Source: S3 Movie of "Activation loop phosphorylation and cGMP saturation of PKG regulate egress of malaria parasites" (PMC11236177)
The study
The authors change individual amino acids of PKG, the only known cGMP sensor of Plasmodium falciparum, in blood-stage parasites grown in human red blood cells, and test what each change does to the parasite and to the enzyme.

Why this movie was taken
It is part of the tests of tyrosine 214, a reported phosphorylation site in cGMP-binding domain B. In line pkgY214A, rapamycin (RAP) replaces normal PKG with a version carrying alanine at this position, fused to eGFP. The single panel overlays DIC (grey) and eGFP (green). Green marks RAP-treated parasites making the mutant PKG; DMSO-treated control parasites keep normal PKG, have no eGFP and are seen by DIC only. Both appear to share the field. Parasites are late-stage schizonts. The methods give DIC every 10 s for 30 min, with fluorescence every 2 min; no clock is printed, so the exact timing of this file is unsure. Scale bar 10 µm.

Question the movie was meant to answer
How do schizonts with the Y214A form of PKG behave over time, compared with control schizonts, with respect to egress from the red blood cell?

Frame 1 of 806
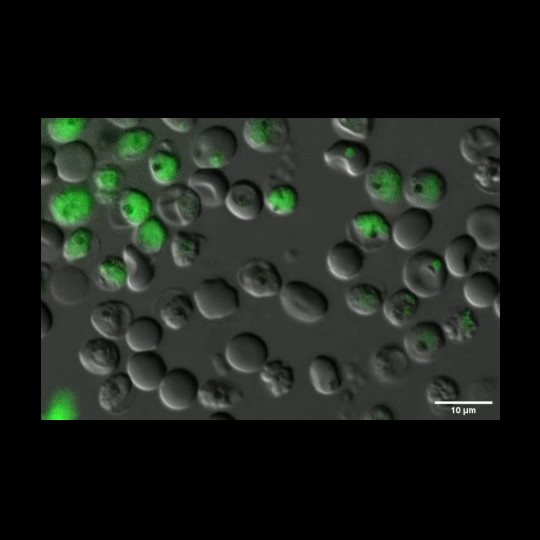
Late *Plasmodium falciparum* schizonts are held inside human red cells, each parasite a package of daughter merozoites around a haemozoin crystal, enclosed first by the parasitophorous vacuole membrane and then by the host membrane. From other work, rising cGMP activates PKG, which drives calcium release and discharge of the protease SUB1 into the vacuole (PMC3649973). The vacuole membrane then breaks, the red cell membrane ruptures and the merozoites scatter to invade new cells. The experiment asks whether PKG can still trigger this when tyrosine 214, in cGMP-binding domain B, cannot be phosphorylated because it is alanine.

Most eGFP-positive parasites, which make Y214A PKG, are still compact and enclosed. The fusion protein fills the parasite body and is missing from a dark spot, probably the haemozoin, and several show a rim of host cell around them. Smooth discs and cups about 5.5–7 µm across are uninfected red cells, the potential hosts. Control schizonts without eGFP look granular inside their host outlines.

A few lumpy clusters, mostly without eGFP but at least one with a weak signal, have lost any clear host outline. They look like merozoites at or past egress, but one frame cannot show when, or whether, they were released. Uneven eGFP brightness may reflect expression, stage or focus.

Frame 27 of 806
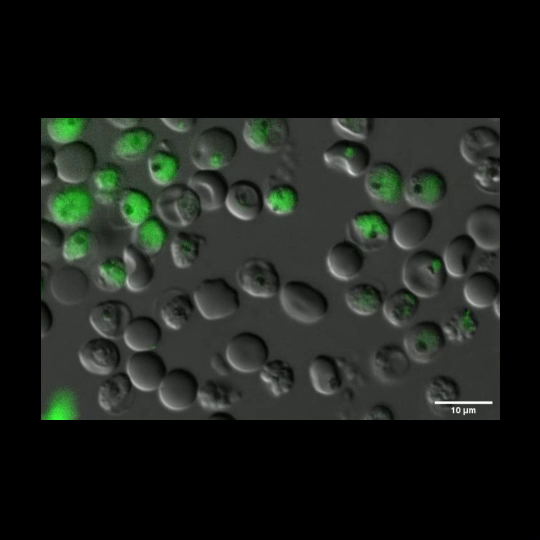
No schizont of either genotype visibly egresses in this interval. The eGFP-positive parasites making Y214A PKG keep their compact bodies, pigment spots and host rims, and the enclosed eGFP-negative controls also stay intact. DIC carries this reading, because the eGFP image is not renewed here. Because the controls are equally quiet, this says nothing yet about a defect in the mutant. Schizonts in a culture reach the cGMP trigger at different times, and the final rupture is known to be abrupt, so a short stretch without events is expected.

The lumpy clusters also hold their arrangement, so none is caught in the act of dispersing. Those already divided into separate bodies, such as the weakly eGFP-positive one, are probably merozoites left clumped after an earlier rupture. Those with a smooth side could equally be segmented schizonts with the host membrane drawn tightly around them; stillness alone cannot separate the two.

A floating cell, seen as a dark blur out of focus, drifts in over the group of mutant parasites late in the interval. A few eGFP signals are small bodies inside largely smooth red cells. These are probably younger parasites, which should not be counted as schizonts failing to egress.

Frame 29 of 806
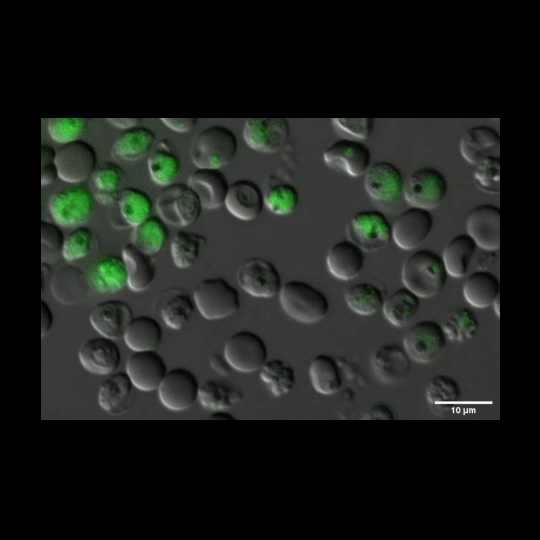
No schizont has egressed; a floating infected cell is passing over the mutant schizont that lies against the folded red cell. The fluorescence image is renewed at this moment, so the floating cell's out-of-focus eGFP is laid over the schizont, roughly doubling the signal there and making it broad and fuzzy. DIC has followed a blurred body drifting across this part of the field over the preceding frames. Beneath the haze, the schizont's ridge and dark patch stay where they were, and no separate merozoites appear, as rupture of the vacuole and red cell membranes would require. An out-of-focus eGFP-positive body elsewhere disappears in the same renewal and is probably the same cell, since moved.

The spread of eGFP is therefore no evidence that Y214A PKG can trigger egress. The floating cell carries eGFP, so it probably holds a parasite making the mutant protein.

The other enclosed schizonts, mutant and control, remain intact, so their egress cannot yet be compared.

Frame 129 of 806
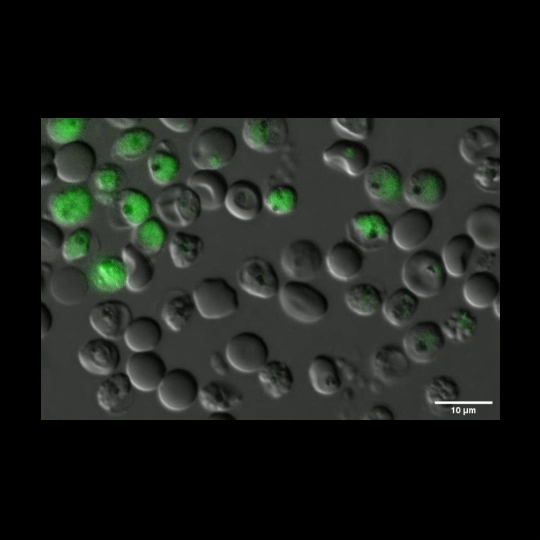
No schizont of either genotype visibly egresses over these 100 frames. The enclosed parasites making Y214A PKG keep their compact bodies and pigment spots, and the enclosed eGFP-negative controls also stay whole, so the comparison is still open.

The mutant parasite beside the folded red cell is intact. Once the floating cell has moved off it, DIC shows its compact body and host outline unchanged, with no merozoites beside it. The broad eGFP still lying over it is a held-over picture, because fluorescence is not renewed during this interval.

The one obvious movement is that floating cell. Its blur crosses the angular red cell, then sinks into focus in the open space within about 25 frames and drifts between its neighbours. It turns as it goes, showing and then hiding a dark round spot, probably the pigment of its parasite. Its eGFP cannot be judged until the next fluorescence image, so the absence of signal does not make it a control. This is passive transport, with no sign of invasion.

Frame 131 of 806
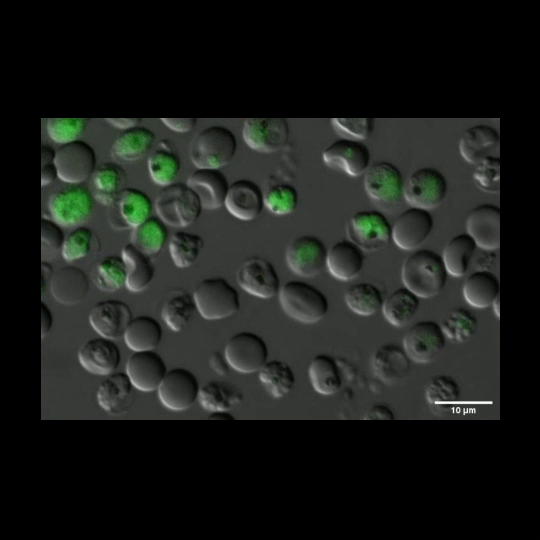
The mutant parasite beside the folded red cell remains unegressed. With fluorescence renewed, its eGFP is again confined to a compact region next to a signal-free part of the host cell, inside a visible outline. Broken membranes and spread merozoites could not repack like this.

The loose cell in the open space now shows eGFP across its middle, so it is an infected cell making Y214A PKG. Its out-of-focus light lay over the schizont when the previous eGFP image was taken. Fluorescence is taken far less often than DIC, about once for every 20 DIC images here, so the old eGFP image stayed in place while DIC already showed the cell moving away. One infected cell drifting thus explains both changes, with no need for PKG to have been suddenly expressed or lost.

The other enclosed schizonts, mutant and control, stay intact. No egress is established for either genotype, so the effect of Y214A remains untested.

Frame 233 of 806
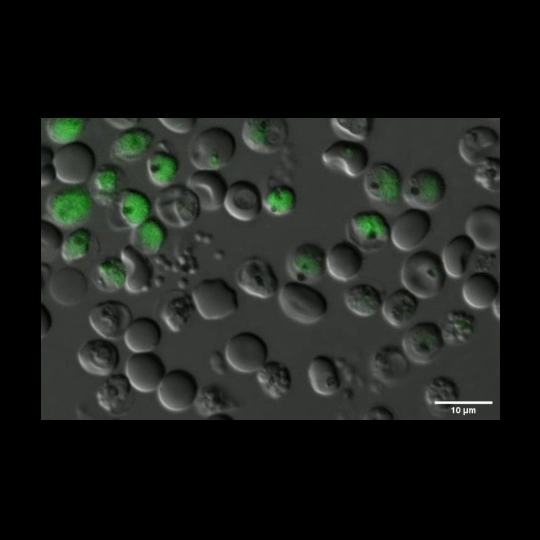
The first clear egress comes from a lumpy schizont below the bright eGFP-positive cells. It holds its packed shape for most of the interval, then within two or three DIC images loosens into distinct merozoites, a few already thrown clear, which scatter over about 10 µm. From other work, PKG-triggered SUB1 release activates SERA6, which degrades β-spectrin in the red cell's cytoskeleton before the membrane ruptures (PMC8167364); the long quiet and sudden burst fit such a cascade. The parasite is presumably a control with normal PKG, but it carried a faint eGFP signal around its pigment, about as strong as in some enclosed weakly positive parasites, so its genotype is not certain.

A second schizont, near the lower edge and essentially without eGFP, probably egresses about ten frames later. Its smooth rim suddenly breaks into merozoite-sized bumps and the mass blurs, as if thrown out of focus. Its merozoites have not scattered, so release is not yet confirmed.

At least some of the lumpy clusters are thus intact schizonts, their host membrane probably drawn tightly around the merozoites.

The clearly eGFP-positive schizonts stay enclosed, including those nearest the burst. Conditions therefore permit egress, but these events cannot establish a Y214A defect. The loose eGFP-positive cell merely rolls, carrying its dark spot around.

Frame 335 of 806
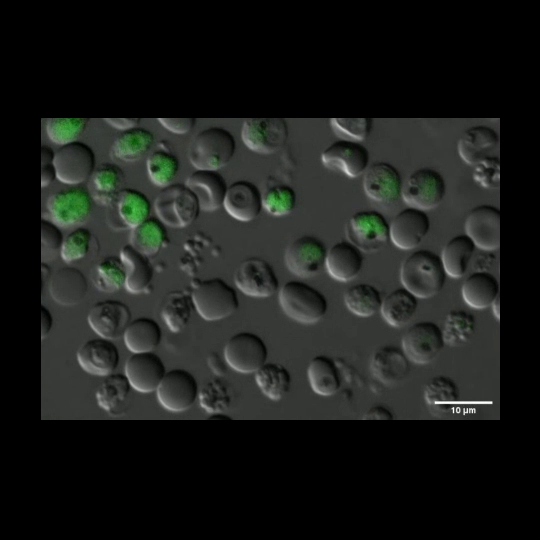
The blurred cluster near the lower edge returns to focus in the second half of the interval as a rosette of distinct merozoites without its former smooth rim. That confirms it as the second egress, from a schizont essentially without eGFP and so presumably a control with normal PKG. Its merozoites stay clumped, so rupture of both membranes need not disperse them.

A third schizont without clear eGFP, at the far upper edge, begins to open at the very end. Its smooth outline is suddenly replaced by separate, merozoite-sized bodies.

The merozoites from the first egress have stopped spreading. They shift slightly but remain in a loose group, which fits known egress: elastic recoil of the host membrane throws them out, and they then travel little unless they glide or meet a red cell. One reaches the corner of the angular red cell early in the interval and stays there, suggesting attachment. The cell was angular before contact, so its shape is not a response, and no entry is visible.

The clearly eGFP-positive parasites making Y214A PKG stay enclosed, but several controls do too, so a defect is not yet established. The loose eGFP-positive cell keeps rolling, with its parasite intact.

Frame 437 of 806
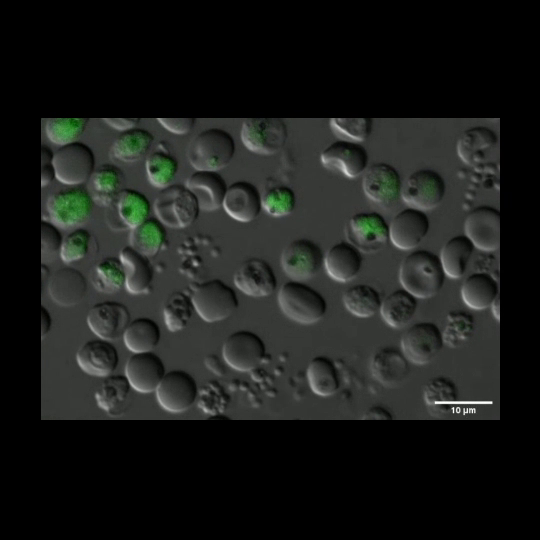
Two schizonts without clear eGFP, presumably controls with normal PKG, release their merozoites. The lumpy one at the far upper edge, which had just begun to open, comes apart in stages and leaves a loose trail; some of its merozoites come to lie on the neighbouring red cell. The one against the round red cell stays packed until late. It then rounds up with its merozoites more distinct for one DIC image, and bursts in the next, scattering them. Rounding of the vacuole is known to precede rupture (PMC11731718), and this may be its last moment. At least one merozoite touches the round cell without visible entry.

The tally is now four egresses from schizonts with little or no eGFP, and none among clearly eGFP-positive parasites making Y214A PKG, which hold their compact bodies; the weakly eGFP-positive cluster also stays packed. This begins to suggest a block or delay in mutant PKG signalling. However, the lumpy controls look more segmented than many eGFP-positive parasites, so younger age could also explain the difference, and several controls remain enclosed. The loose eGFP-positive cell still only rolls.

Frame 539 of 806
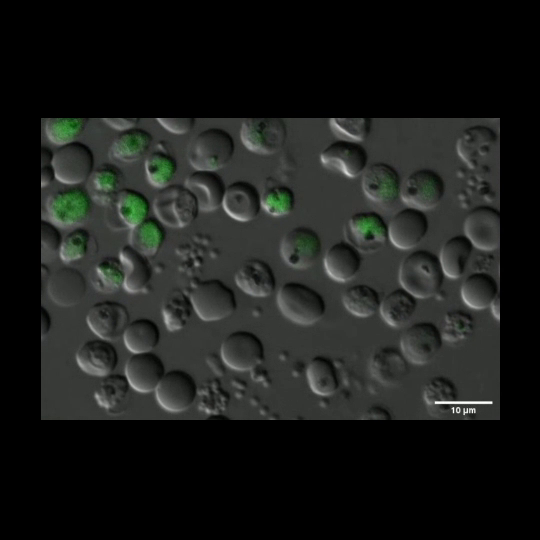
No new schizont clearly egresses, so the biology now lies in the fate of merozoites already released. Those beside the round red cell thin out, some drifting into open space, while a small clump stays at that cell's lower edge. This fits adhesion, but the host keeps its smooth outline and no merozoite is seen entering. At the far upper edge, a merozoite lies over the red cell above the loose trail throughout the interval, and by the end another is docked at the cell's lower tip, where the border is drawn out toward it. Merozoites are known to attach to red cells and deform them before entry, which then takes only tens of seconds (PMC7644091). A merozoite that sits this long without entering has probably failed to invade, or is merely stuck. The cell's fold was there before any merozoite arrived, so it is not a response.

The tally stays at four egresses from schizonts with little or no eGFP and none from clearly eGFP-positive parasites making Y214A PKG. Their continued enclosure lengthens the apparent delay, but several controls also remain closed, so differences in maturity still matter. The loose infected cell rolls and shifts; its eGFP briefly lies outside its outline only because fluorescence updates later than DIC, not because it leaks.

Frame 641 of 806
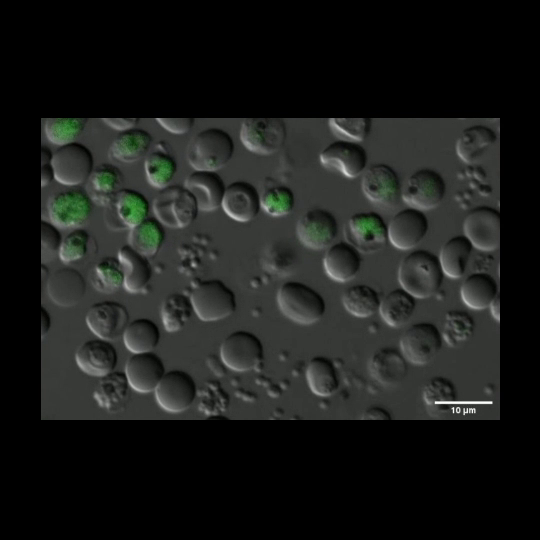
A fifth schizont, in the open centre, probably egresses late in the interval; only a trace of eGFP marked it at the start, so it is presumably a control with normal PKG. It keeps its smooth host outline until then and loses it between one DIC image and the next. A blurred mass and a few separate, merozoite-sized bodies replace it. The blur is probably merozoites and remnants thrown out of focus; simple floating away would not readily explain the new small bodies. The final membrane rupture is therefore abrupt even in a schizont that looked well enclosed.

Another control schizont, below the rounded red cells at the lower left, changes slowly instead. Its merozoites become individually distinct around the pigment while a faint host rim persists. This would fit loss of the vacuole membrane before the red cell membrane, which elsewhere takes about 6 minutes on average (PMC11731718), but DIC does not show the vacuole membrane.

Parasites clearly making Y214A PKG still show no egress, so the apparent block or delay gains support, although maturity is still uncontrolled.

Merozoites at the round red cell shift along its edge without visible entry. The merozoite docked on the upper red cell pulls its lower tip outward, then leaves, and the cell rounds up again. The deformation was therefore reversible contact, not invasion.

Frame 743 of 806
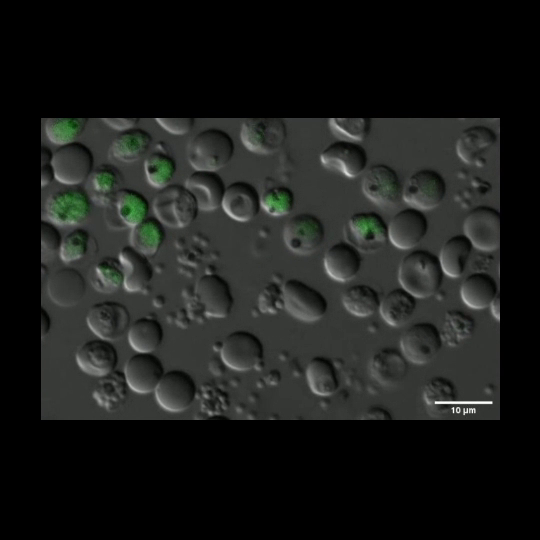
A sixth schizont egresses, one without any eGFP from the start and so presumably a control with normal PKG. Packed beside the angular red cell until mid-interval, it abruptly breaks open, and its merozoites spread and collect along that cell. The red cell soon narrows and its near edge curves around them. Merozoite adhesion could be deforming it, though tilting is also possible, since the shape changes within a single DIC image; no entry is visible.

The fifth egress is now confirmed: its blurred mass sinks into focus as a cluster of distinct merozoites without a host outline, which settles against the oval red cell and stays there. These merozoites remain clumped, perhaps around residual haemozoin, as did those of the second egress. The lower-left control schizont, by contrast, keeps its distinct merozoites inside a faint host rim.

The tally is six egresses from schizonts with little or no eGFP and none among clearly eGFP-positive parasites making Y214A PKG, which stay enclosed. This strengthens the case for a block or strong delay, but maturity remains uncontrolled. The weakly eGFP-positive cluster also stays packed; its signal has faded steadily toward background, as in the weak enclosed parasites, so bleaching rather than loss of the protein probably explains it.

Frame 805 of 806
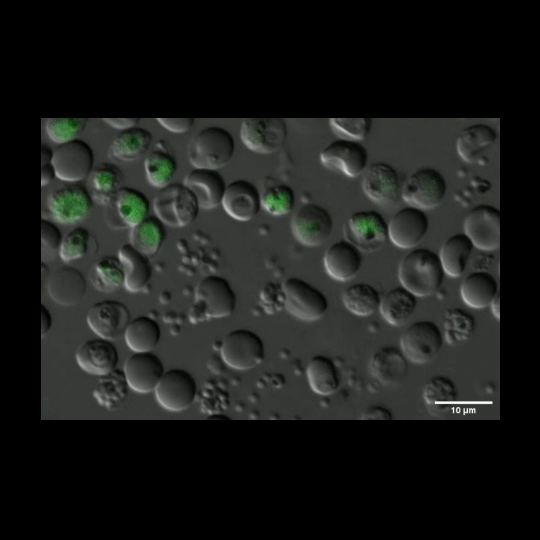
No further schizont clearly egresses, and the recording ends with six egresses from schizonts with little or no eGFP, presumably controls, and none from parasites clearly making Y214A PKG. The mutants stay enclosed, and the loose one still rolls intact. This supports a block or strong delay in PKG-triggered egress, but does not locate the fault. Losing tyrosine 214 could remove a phosphorylation site or disturb domain B itself, and parasite age needs a separate control. The lower-left control schizont ends as a rosette of distinct merozoites with only a trace of host rim, either stalled late in egress or about to release them.

Released merozoites keep rearranging. Those beside the angular red cell gather at its lower corner with a dark body, probably the residual body with haemozoin, overlapping the cell. The cell's near side fills out again, so its earlier narrowing was reversible deformation or tilt. The merozoite low on the round red cell stays attached until late, then shrinks to a small bump. Entry is possible, but it could have slipped beneath the cell or detached; no internal parasite is visible.

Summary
Late schizonts pack merozoites inside a vacuole membrane and a red cell membrane. In other work, cGMP-activated PKG mobilises calcium and releases SUB1 (PMC3649973), leading to rupture of both membranes. This movie shows only the outcome. Frame numbers are used because timing is uncertain: DIC is renewed every five frames and eGFP every 20 DIC images, so the file spans about 27 min if DIC was every 10 s, or about 16 min if eGFP was every 2 min.

The first 131 frames were quiet; broad eGFP over one mutant at frame 29 came from a floating infected cell. Six schizonts with little or no eGFP, presumably with normal PKG, then opened: near frames 212, 221, 335, 430, 627 and 683. Most opened abruptly after long stasis, as expected of a threshold-triggered cascade; the upper one separated in stages. Merozoites scattered or, in the second and fifth, stayed clumped. Some contacted red cells, without confirmed invasion. More than a dozen clearly eGFP-positive parasites stayed enclosed through frame 805. Their eGFP dimmed steadily, probably through bleaching, without abrupt release.

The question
Partly answered. Schizonts clearly making Y214A PKG did not visibly egress, whereas six presumed controls did, which supports a block or strong delay in mutant egress. Compare frames 1, 335, 539 and 805, with the events above. In the companion movie of eGFP-tagged, unmutated PKG, at least four eGFP-positive schizonts burst, so the tag and the imaging light do not by themselves prevent egress.

The comparison is not decisive. Several controls also stayed closed, and some eGFP-positive cells look younger or less segmented. Genotype is presumed from eGFP: the first burster carried a faint signal comparable to some enclosed weak parasites, three others only a trace, and weak signals faded to background by the end, so genotype must be read from the first frames. The movie cannot tell loss of phosphorylation from disturbed cGMP binding or protein folding.

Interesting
1. Some schizonts seem to pause between steps. A weakly eGFP-positive cluster of distinct merozoites stays packed throughout, and a lower-left control loosens from about frame 600 inside a faint host rim. They could be stalled after vacuole breakdown, tightly wrapped, or released but sticky. Low confidence; label vacuole and red cell membranes, and genotype cells with a stronger marker.

2. Bright mutants look less segmented than the controls that burst, although one large mutant's eGFP becomes more lobed after about frame 590. Y214A PKG might affect maturation, or stages may simply be mixed. Low confidence; synchronise with a reversible PKG inhibitor acting on both forms, stage by electron microscopy, and test whether calcium ionophore or a phosphodiesterase inhibitor rescues egress.

3. Red cells beside released merozoites change shape: one has its tip drawn out by a docked merozoite and rounds up when it leaves (539–641), and the angular cell narrows and refills (703–805). This may be reversible deformation by merozoites that fail to enter. Moderate confidence in contact, low in cause for the angular cell, since cells tilt; image in three dimensions with a red cell membrane dye, with and without invasion inhibitors.

